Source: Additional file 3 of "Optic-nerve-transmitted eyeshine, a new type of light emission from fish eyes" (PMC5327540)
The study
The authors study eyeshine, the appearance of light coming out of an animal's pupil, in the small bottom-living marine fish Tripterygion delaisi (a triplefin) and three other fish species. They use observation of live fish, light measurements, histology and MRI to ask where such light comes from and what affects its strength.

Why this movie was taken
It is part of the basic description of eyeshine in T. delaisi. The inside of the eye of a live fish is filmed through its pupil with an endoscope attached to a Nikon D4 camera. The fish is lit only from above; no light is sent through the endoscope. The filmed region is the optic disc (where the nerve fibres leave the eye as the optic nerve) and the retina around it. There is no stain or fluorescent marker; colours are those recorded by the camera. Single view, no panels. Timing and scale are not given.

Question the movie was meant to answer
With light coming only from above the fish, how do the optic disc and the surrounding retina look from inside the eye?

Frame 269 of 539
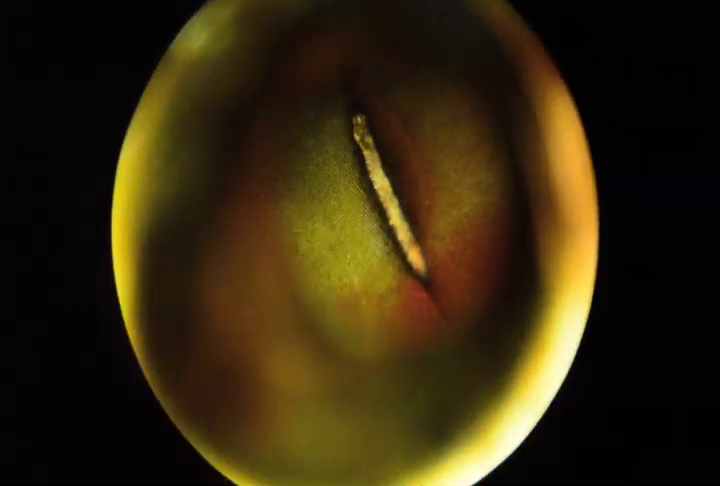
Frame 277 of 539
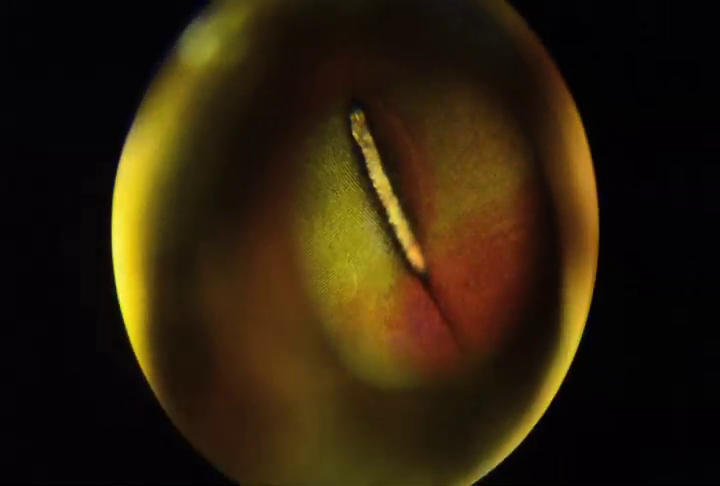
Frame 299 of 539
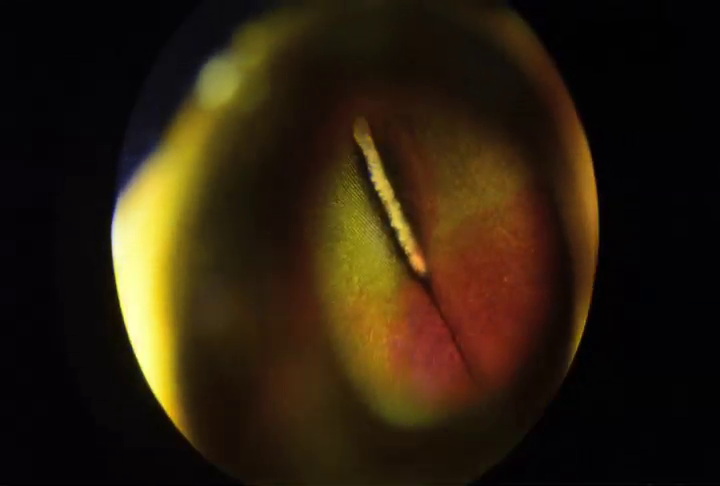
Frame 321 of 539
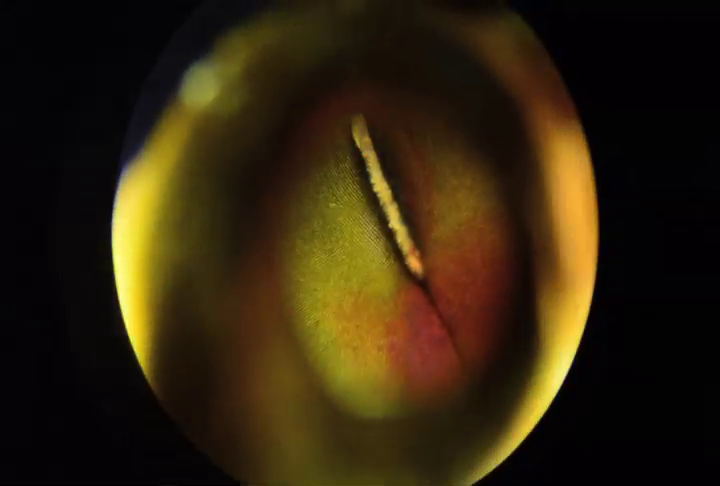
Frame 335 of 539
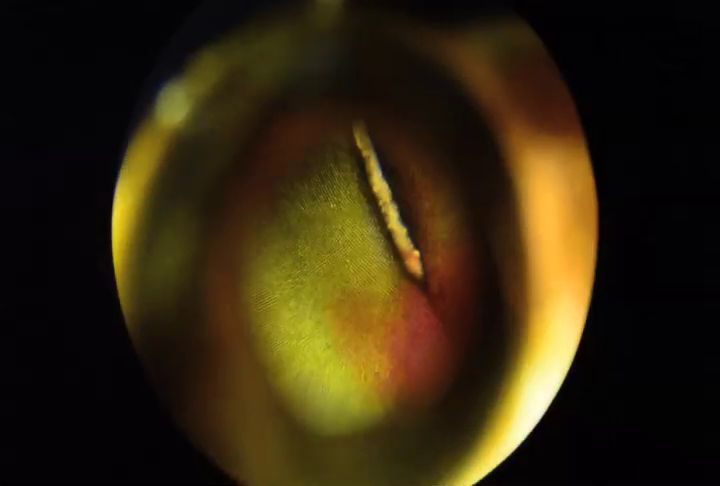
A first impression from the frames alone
The long-wavelength return forms a wedge fanning out from the disc tip, with abrupt edges. Seen: the reddish return is not a diffuse patch. On the row-bearing side, a pink area meets an orange transition along a fairly straight, ragged edge (clearest at 457-462). On the far flank, brick-red tissue meets paler retina along an oblique border running from near the disc tip (293-308, 425-446). The seam divides the wedge. The layout returns after being hidden, so it is largely tied to tissue. Known: the choroid of many teleosts is organised around the optic nerve and embryonic fissure, often with a horseshoe-shaped choroidal rete open at the fissure. Inference: the wedge may mark a sector with a different blood supply, thickness or pigmentation behind the receptors. Such a sector would give the eye a direction-dependent long-wavelength eyeshine.

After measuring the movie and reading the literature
A red wedge beside the fish's optic nerve
In one live triplefin eye lit from above, the back of the eye glows yellow-green except for a red wedge that spreads from one end of the nerve exit on both sides of a dark seam; what causes the colour change was not tested.

What causes this wedge is untested: one eye, one lamp arrangement, no spectrum and no section across its borders.

What is seen is clear. With light only from above, the back of the eye glows yellow-green, except for a red sector beyond one end of the bright optic disc. A dark seam continues the disc's line and divides the sector unevenly. I tracked the disc tip and measured colour on arcs around it. In 153 of 227 frames tracking was good; the far border was found in all 153 (-35 deg, SD 2.5) and the row-side border in 151 (113 deg, SD 5.6), with the seam at 62 deg. Neither follows the visible window as it slides some 70 px. Frames 308 and 425 are outliers on the row side.

Two points of the description change. The wedge is not extra red: at the row-side border red falls slightly (189 to 153) while green falls from 138 to 50. And only one of its two borders is fairly abrupt, with a green step followed by a blue step; the far one is a gradient of about 55 px.

The best account, about 50%, is a local difference behind the retina beside the falciform process. A companion paper on this species reports that process running nasoventrally from the nerve head, and a stratum argenteum with yellow chromatophores (PMC5732991). If that yellow layer were reduced or masked beside the seam, blood-rich tissue could colour the light. Evidence is mixed. Blue rises at the border, which added melanin alone would not give, but the pink area is not bluer than yellow-green retina further away (B/R 0.061-0.073 against 0.070-0.092), and the far border shows no clear blue rise. The choroidal rete is neither shown nor excluded.

The first reader took persistence as a sign of tissue. It argues against camera and pupil artefacts, but the disc hardly moved in the image, so eye, head and lamp may have kept one geometry. Tissue behind a translucent eyecup could then also give a fixed pattern (about 30%). Moving the lamp is still the right test.

No other movie shows the fundus (0 of 3). The source paper mentions only a 'greenish glow', yet its Fig. 2c shows the red far-flank corner without comment; it may be the same fish. The cyan-filtered discs of Fig. 3 cannot test it. Toadfish funduscopy, cited in PMC5943592, was out of reach.

Red eyeshine from one range of directions would follow optically, but was not shown; movie 2 is ambiguous. What is left as new is a map of one eye.

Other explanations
1. Light coloured or shaded by tissue behind a translucent eyecup (muscle, vessels, skin, brain), or uneven lamp light: about 30%. For: lit from above; far border broad (about 55 px). The disc moved no more than about 10 px in most tracked frames, about 1 deg if its length of roughly 190 px is the paper's 19.6 deg, so eye, head and lamp may have kept one geometry; fixed borders do not exclude this. Against: the row-side steps are fairly fine (12-30 px), and both sides of the sector meet at the disc tip and seam.
2. Reflected yellow-green beside transmitted red light (lamp light off the stratum argenteum in one part, transmission in the other): about 12%; could combine with either account.
3. Camera, pupil-edge or endoscope artefact: under 5%. Borders do not follow the window and Fig. 2c shows the far border. Camera colour processing may still exaggerate the contrast.
4. Red fluorescence, known for this fish's iris: under 3%; red is no higher inside the wedge than outside on the row side.

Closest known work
Nearest: PMC5732991 (opened; same species): stratum argenteum with yellow chromatophores; falciform process running nasoventrally from the nerve head. What is left as new: a colour-distinct sector of the live fundus on both sides of that line, with its angles and colour steps; no such map in the passages I read.
PMC5327540 (source; opened): defines PET eyeshine, calls it greenish; Fig. 2c shows part of the sector without comment.
PMC5943592 (opened; Scorpaena porcus): reflected and transmitted daytime eyeshine through a translucent choroid; same mechanisms, whole-pupil values, no sector in the passages read. It cites Grover & Zigman 1991 on toadfish funduscopy, which I could not read and which might show a similar pattern.
PMC7447425, PMC5826230 and PMC7215994: search openings only, not opened; leads on retinal oxygen supply and fissure closure.

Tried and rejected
Window-edge artefact: no relation of border angle to window position. 'More red light': rejected on the row side. Equal edge sharpness: rejected. 'Pink part bluer than the yellow-green retina': holds only beside the border, not against row retina further off, so my earlier weight on it was reduced. My statement that the wedge is centred on the seam was wrong: 97 against 51 deg. Automatic 20-80% widths in a check (24-34 px) used rough end levels and are superseded by a check. The seam finder gave false values near 46 deg in some frames where the window cut the seam off (SD 6.5). 74 of 227 frames failed the tracking threshold, many around 340-400, so they say nothing. Movie 2: pupil R/(R+G) 0.53 in the nerve beam and about 0.60-0.62 off it; blue falls 40 to 14 in frames 521-525 with R and G unchanged, either fish movement or a codec refresh; not used. Literature searches returned mostly mammalian work and no match.

